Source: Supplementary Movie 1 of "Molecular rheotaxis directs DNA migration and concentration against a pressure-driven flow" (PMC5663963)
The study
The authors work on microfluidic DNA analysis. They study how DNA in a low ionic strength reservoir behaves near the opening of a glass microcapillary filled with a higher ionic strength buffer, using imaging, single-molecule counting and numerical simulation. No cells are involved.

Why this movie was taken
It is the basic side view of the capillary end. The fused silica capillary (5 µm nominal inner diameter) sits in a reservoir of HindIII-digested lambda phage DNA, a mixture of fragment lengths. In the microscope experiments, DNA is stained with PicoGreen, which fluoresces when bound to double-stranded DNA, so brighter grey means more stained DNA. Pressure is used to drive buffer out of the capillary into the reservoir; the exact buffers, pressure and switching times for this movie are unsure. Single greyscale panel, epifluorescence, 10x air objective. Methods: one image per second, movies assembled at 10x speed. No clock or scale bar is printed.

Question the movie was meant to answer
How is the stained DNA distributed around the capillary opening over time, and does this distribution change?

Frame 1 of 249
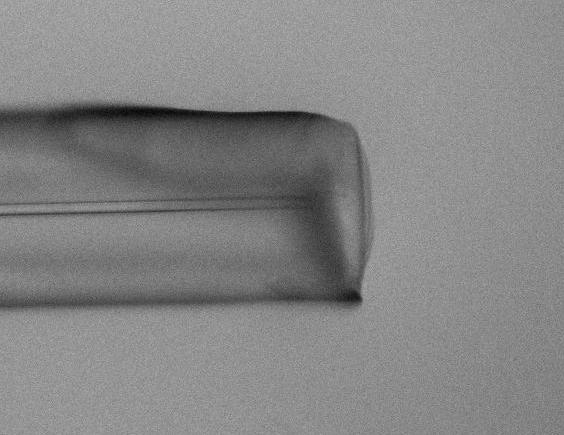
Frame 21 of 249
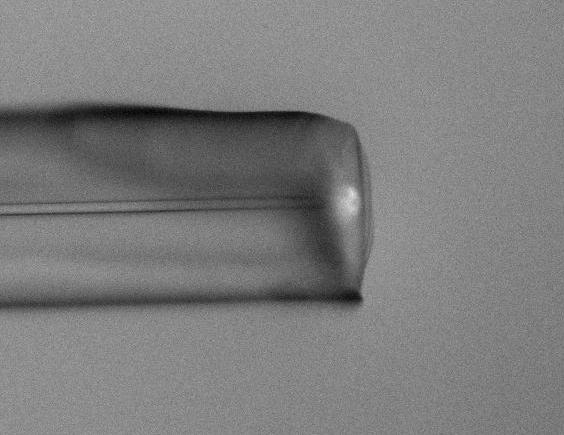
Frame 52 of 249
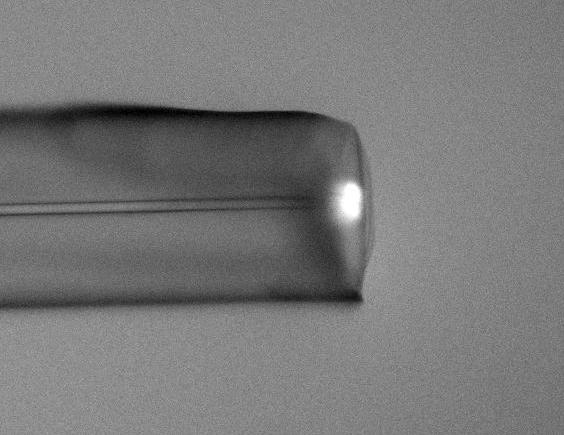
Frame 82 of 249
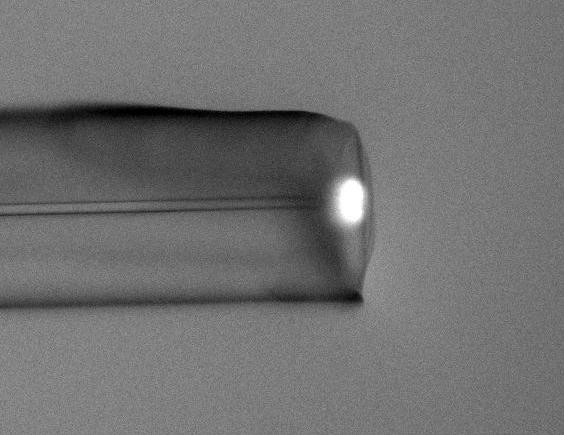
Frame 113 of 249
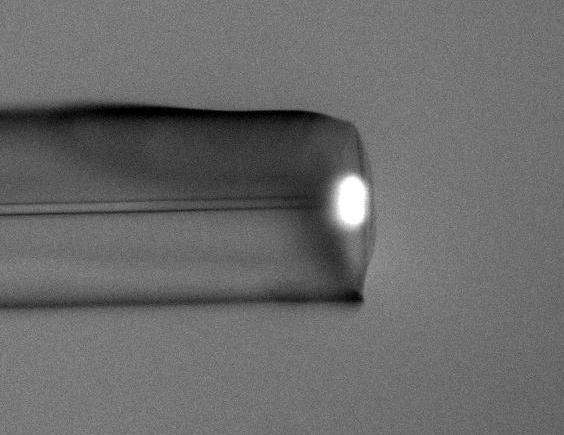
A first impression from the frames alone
DNA concentrates where outflow should dilute it. Seen: PicoGreen signal at the opening starts as indistinguishable from the reservoir, forms a faint patch by about frame 8, saturates by about frames 29 to 36, and keeps growing in place to about frame 199, while most of the reservoir gets dimmer. A general increase in light therefore cannot explain it. Known: buffer outflow alone dilutes and carries solutes away, so an inward transport is needed. Inference: a field acting on charged coils, either a diffusion potential and diffusiophoresis from the salt gradient or a streaming potential made by the flow itself, opposes the jet and holds coils where the speeds match. The onset within seconds fits a near-mouth field better than slow diffusion across the reservoir. This movie cannot tell the two fields apart.

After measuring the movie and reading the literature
DNA gathers at a capillary mouth despite outflow
Stained DNA piles up into a growing bright blob at the mouth of a glass capillary although salty buffer is reported to be pumped out of it, which is exactly the effect the source paper was written to report and explain.

Stated first: the tests that would fix the cause in this very capillary (matched salt, swapped salt, neutral wall) are not in the movie set and could not be run. The cause rests on the authors' other experiments.

What is seen is firm. The patch over the bore climbs almost linearly, about 2.7 grey levels per frame, while the glass face below stays flat. None of 207 background regions comes near its relative slope. Growth from a near-dark mouth recurs in 3 of 3 other flow movies that start dark, and is absent in 1 of 1 no-flow movie. Movie 6 begins with a full bolus, so it cannot test onset, but its bolus is eventually lost, leaving a clean bore. There, at least, the DNA was held and not glued.

Several measurements go against the first reader's wording. Saturation begins at frame 26 in the centre but covers the patch only around frame 47, and growth runs on to frame 248. The spot already exceeds the end face at frame 1, so onset cannot be timed. The reservoir's dimming is mainly an additive drop shared with the glass, so it does not show depletion.

The reader offered a salt-gradient field or a streaming potential. The paper favours the first. Of six buffer pairs, only the two with concentrated Tris-HCl inside and dilute buffer outside worked, one of them with a neutralising polymer on the wall; Tris-HEPES failed. Swapping KCl, NaCl and HCl moved the counted concentration from about 1 to 10 to over 100. Outflow into matched buffer gave no DNA, the dilution one would expect. Diffusiophoresis against outflow is therefore about 92% likely.

Two results temper this. For Tris-HCl, the buffer family of this movie, the simulation predicts roughly 2 to 4-fold where experiment gives roughly 16 to 110-fold. And some accumulation happens without flow: about 4 to 14-fold, or 7 to 30-fold, in two experiments. Flow strengthens the effect; it is not strictly required. Fluorescence is also an imperfect measure, since it disagrees with molecule counts, although counting confirms large gains.

The finding is the paper's headline. Its text cites this movie for it and Fig. 1 shows the same side-view sequence. The nearest other paper I opened, PMC10416570, concentrates beads and liposomes by related physics in another geometry. Nothing is left as new, so interest is scored low.

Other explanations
Streaming potential as main driver (about 3%): for, flow increases accumulation; against, it persists with PVP (1 pair) and with neutral walls in simulation, occurs at 0 psi, and is lost with matched 1 mM buffers and Tris-HEPES. Residual wall charge under PVP was not reported in what I read. Chemiphoresis or another salt-linked term adding substantially (about 3% as main driver): for, the Tris-HCl simulation shortfall; against, KCl gives about 1x. Stain brightening in the salt mixing zone without extra DNA (about 1% as sole cause): for, the authors show integrated fluorescence and molecule counts disagree (Supp. Fig. 3); against, that figure and others show many more counted molecules after flow, though with TOTO-3 and not PicoGreen. It may bias the intensity curve. Adsorption or aggregation on glass (under 1%): against, the bolus leaves a clean bore in Movie 6, one movie of another run. Illumination, drift or autoscaling (under 1%): against, neighbouring glass does not brighten and drift is under 1 px.

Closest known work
PMC5663963 (opened; the source): same movie, same observation, same explanation; nothing is left as new. PMC10416570 (opened in passages): charged beads and liposomes preconcentrated by diffusiophoresis in flowing salt gradients, and its introduction describes vesicles collecting where opposing diffusio-osmotic and diffusiophoretic velocities balance; different particles and geometry, no DNA bolus at an orifice. PMC9686125 (not opened, abstract opening only): colloids accumulating in microgrooves under steady electrolyte flows. PMC6803674 (not opened, abstract opening only): salinity gradient drives DNA through a nanopore; no accumulation against outflow.

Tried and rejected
Reservoir dimming as DNA depletion: additive change, glass included. Growth law from saturated area: exponent 0.9-1.3, biased by clipping and glare, no scaling claimed. Timing the onset: the spot is already above the end face at frame 1. Movie 6 as a repeat of onset: starts saturated. Frame 249 jump: outside the listed range, abrupt change of picture. Patch position: much of it lies within the glass outline at first; an oblique view of the end face is my untested inference. Searches found no earlier printed DNA case at an outflowing capillary, which does not matter because the source reports it.

